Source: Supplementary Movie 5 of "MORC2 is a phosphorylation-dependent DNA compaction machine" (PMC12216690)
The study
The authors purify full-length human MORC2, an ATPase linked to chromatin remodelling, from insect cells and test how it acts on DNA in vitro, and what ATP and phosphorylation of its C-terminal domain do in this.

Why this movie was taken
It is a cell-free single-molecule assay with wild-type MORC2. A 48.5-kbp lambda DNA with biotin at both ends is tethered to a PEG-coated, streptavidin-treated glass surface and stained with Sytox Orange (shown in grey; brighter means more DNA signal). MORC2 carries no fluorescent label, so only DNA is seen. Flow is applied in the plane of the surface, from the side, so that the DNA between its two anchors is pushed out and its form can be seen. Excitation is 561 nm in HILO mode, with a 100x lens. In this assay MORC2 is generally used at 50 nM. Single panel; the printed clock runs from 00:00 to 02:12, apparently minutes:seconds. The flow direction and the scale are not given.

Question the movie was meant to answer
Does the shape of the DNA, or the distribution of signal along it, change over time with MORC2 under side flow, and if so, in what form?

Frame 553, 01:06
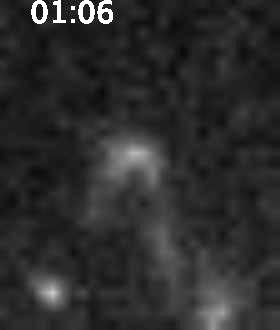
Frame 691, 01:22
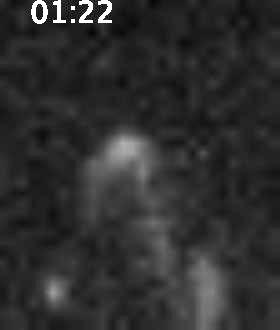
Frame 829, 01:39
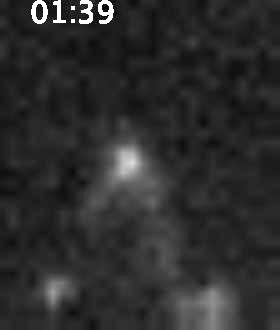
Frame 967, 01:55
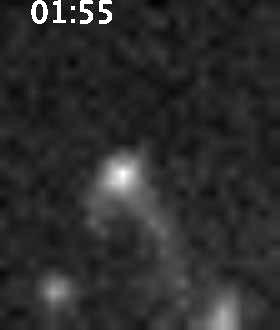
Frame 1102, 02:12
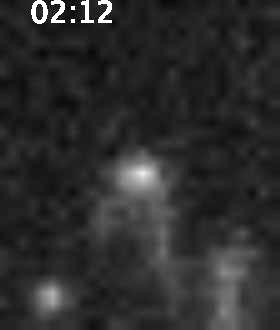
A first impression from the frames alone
After about 95 s as an open coil, the apex collapses in one abrupt, effectively irreversible step into a compact DNA cluster. Seen: the apex is a dim, open arch at 01:34, and by the notes it becomes a tight focus about a quarter of a second later. At 01:37 it is a bright teardrop, and it is still a focus at 02:12. The notes put its share of the loop's DNA at about a fifth before and about 30% after. The fixed basal spot does not change, so flow stop or refocusing is unlikely. Known: tension in a flow-bowed tether is lowest at the apex, so DNA segments meet most often there. Inference: lasting compaction needs a nucleus. This could be several unlabelled MORC2 molecules bridging together, or a pre-formed MORC2 assembly landing from solution. Gradual one-by-one accumulation or steady motor reeling would predict a ramp, which is not seen.

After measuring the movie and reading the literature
DNA loop apex snaps into a compact cluster
In the one flow-bowed DNA loop filmed with the silencing protein MORC2, the far end stays open for about 95 seconds with no measurable build-up, then snaps within a quarter of a second into a bright, shortened knot that lasts the remaining 37 seconds; the cause is not shown.

This rests on one DNA molecule: 1 step in 1 of 1 side-flow loops. The tests that would show its cause (labelled protein, protein-free or ATPase-dead side flow, MORC2 titration) cannot be run here, and the only other wild-type movie opened goes against a general claim, because its cluster grows over seconds in bursts.

MORC2 is a DNA-clamping ATPase that packs DNA. Here a long DNA held at both ends is bowed by flow into a loop, and only the DNA is visible. The first reader saw the far end of the loop collapse suddenly into a lasting cluster. The pixels confirm this.

For about 95 s the apex is an open, fluctuating arch with no upward trend in brightness. Frame 791 is an arch; the next kept frame, 0.24 s later, is a tight focus. Apex brightness goes from about 105 to 174 units, and rises slower than roughly half a second fit badly. Brightness never returns to the old level for more than one kept frame in the remaining 37 s. The loop tip retreats by 20 pixels, which suggests DNA length was packed away.

Trivial causes mostly fail. A neighbouring flow-bent DNA keeps its intensity and centroid, the fixed spot keeps its position, and there is no splice. Some measurements qualify the picture: total loop signal rises about 7%, the fixed spot's brightness drifts earlier, and the loop shortens further late on. 'Irreversible' is shown only for 37 s.

Elsewhere, lasting clusters appear in 2 of 2 active-protein movies and 0 of 3 inactive ones, though the N39A movie is shorter than this loop's delay. Of six phosphodead clusters, two rise in about 0.12 s and four in 0.5-1 s.

The best reading is a delayed, all-or-none collapse of slack DNA held by several MORC2 bridges. Landing of a ready-made MORC2 assembly remains open. A lone crosslink is less likely, because the tip retreats. Cooperativity is inferred, not shown.

The paper already states that side flow shows stable clusters, not gradually growing loops, and fits lag and compaction times of seconds; I found no plot of this step. Delayed, low-tension condensation is known for bacterial SMC, stable side-flow clusters for cohesin, and single-step bridging for cohesin. What remains new is a clean sub-second step in one loop, and a reason to refit the authors' single traces for steps.

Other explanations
1. A preformed MORC2 assembly or condensate lands on the slack apex: about 30%. For: instant step; MORC2 is reported to form condensates. Against: nothing direct; protein is unlabelled.
2. One MORC2 dimer bridges two segments: about 12%. For: single-step bridging is known for cohesin. Against: DNA beyond one crosslink should still stream downstream, but the tip retreats 20 px.
3. Flow change, refocus, surface sticking, splice, or dye/light-driven collapse: about 6%. Against: neighbour DNA intensity and centroid unchanged, basal spot steady, focus keeps moving, no splice. For: no protein-free side-flow control. N39A by eye shows no cluster, but that movie is only about 85 s, shorter than this lag; the two half-protein movies run about 5 min without a lasting cluster.
4. Motor-like reeling or loop extrusion over seconds: about 2%. Against: exponential rises of 1 s or slower fit badly.

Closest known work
Nearest: PMC12216690 (source, opened): same clusters, lag and stability; describes growth as exponential over seconds and gives no side-flow trace. Left as new: the sub-0.25 s apical step with tip retreat in one loop.
PMC7875533 (yeast cohesin, passages opened): same assay, side flow shows stable clusters rather than loops, bridging-induced phase separation; no apical step in the passages found.
PMC4725763 (B. subtilis SMC, passages opened): lag before compaction read as cooperativity; bridging proteins preferentially compact low-tension DNA; rate scales with concentration to the power 3.6 with ATP. Same logic, other protein, averaged rates.
PMC6881171 (cohesin, passages opened): bridges form in a single step when segments are close.
PMC13189624 (MORC2 condensates, passages opened): proposes condensation-driven compaction; no tethered-DNA step in the passages.
PMC11092872 (theory preprint, passages opened): co-condensation can make polymer collapse abrupt.
PMC11879086 (MORC2 entraps multiple DNAs; abstract only, not opened).
C. elegans MORC-1 (Kim 2019), named in the peer review file, was not found in open full text, so an abrupt step there is not excluded.

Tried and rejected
Flow stop, with neighbouring DNA as gauge: intensity and centroid unchanged; its top edge is clipped by my window and not relied on. Splice or repeated frames: none. Slow pre-step accumulation: no upward slope. Overshoot recoil: first eight post-step frames have tip row 155 versus 138 next, but 21 of 149 post-step windows are as large, so not claimed. Secondary step near frame 905: statistic 5.9 followed by a reversal at 931, not claimed. Foci in the two half-protein movies: isolated spikes, highest 9-frame mean contrast 1.8-1.9; this measure left out the downstream head, which was judged only by eye and by kymograph. N39A by eye and kymograph only. Kilobase conversion: not given, because neighbouring DNA overlaps the loop and post-step pixels saturate.

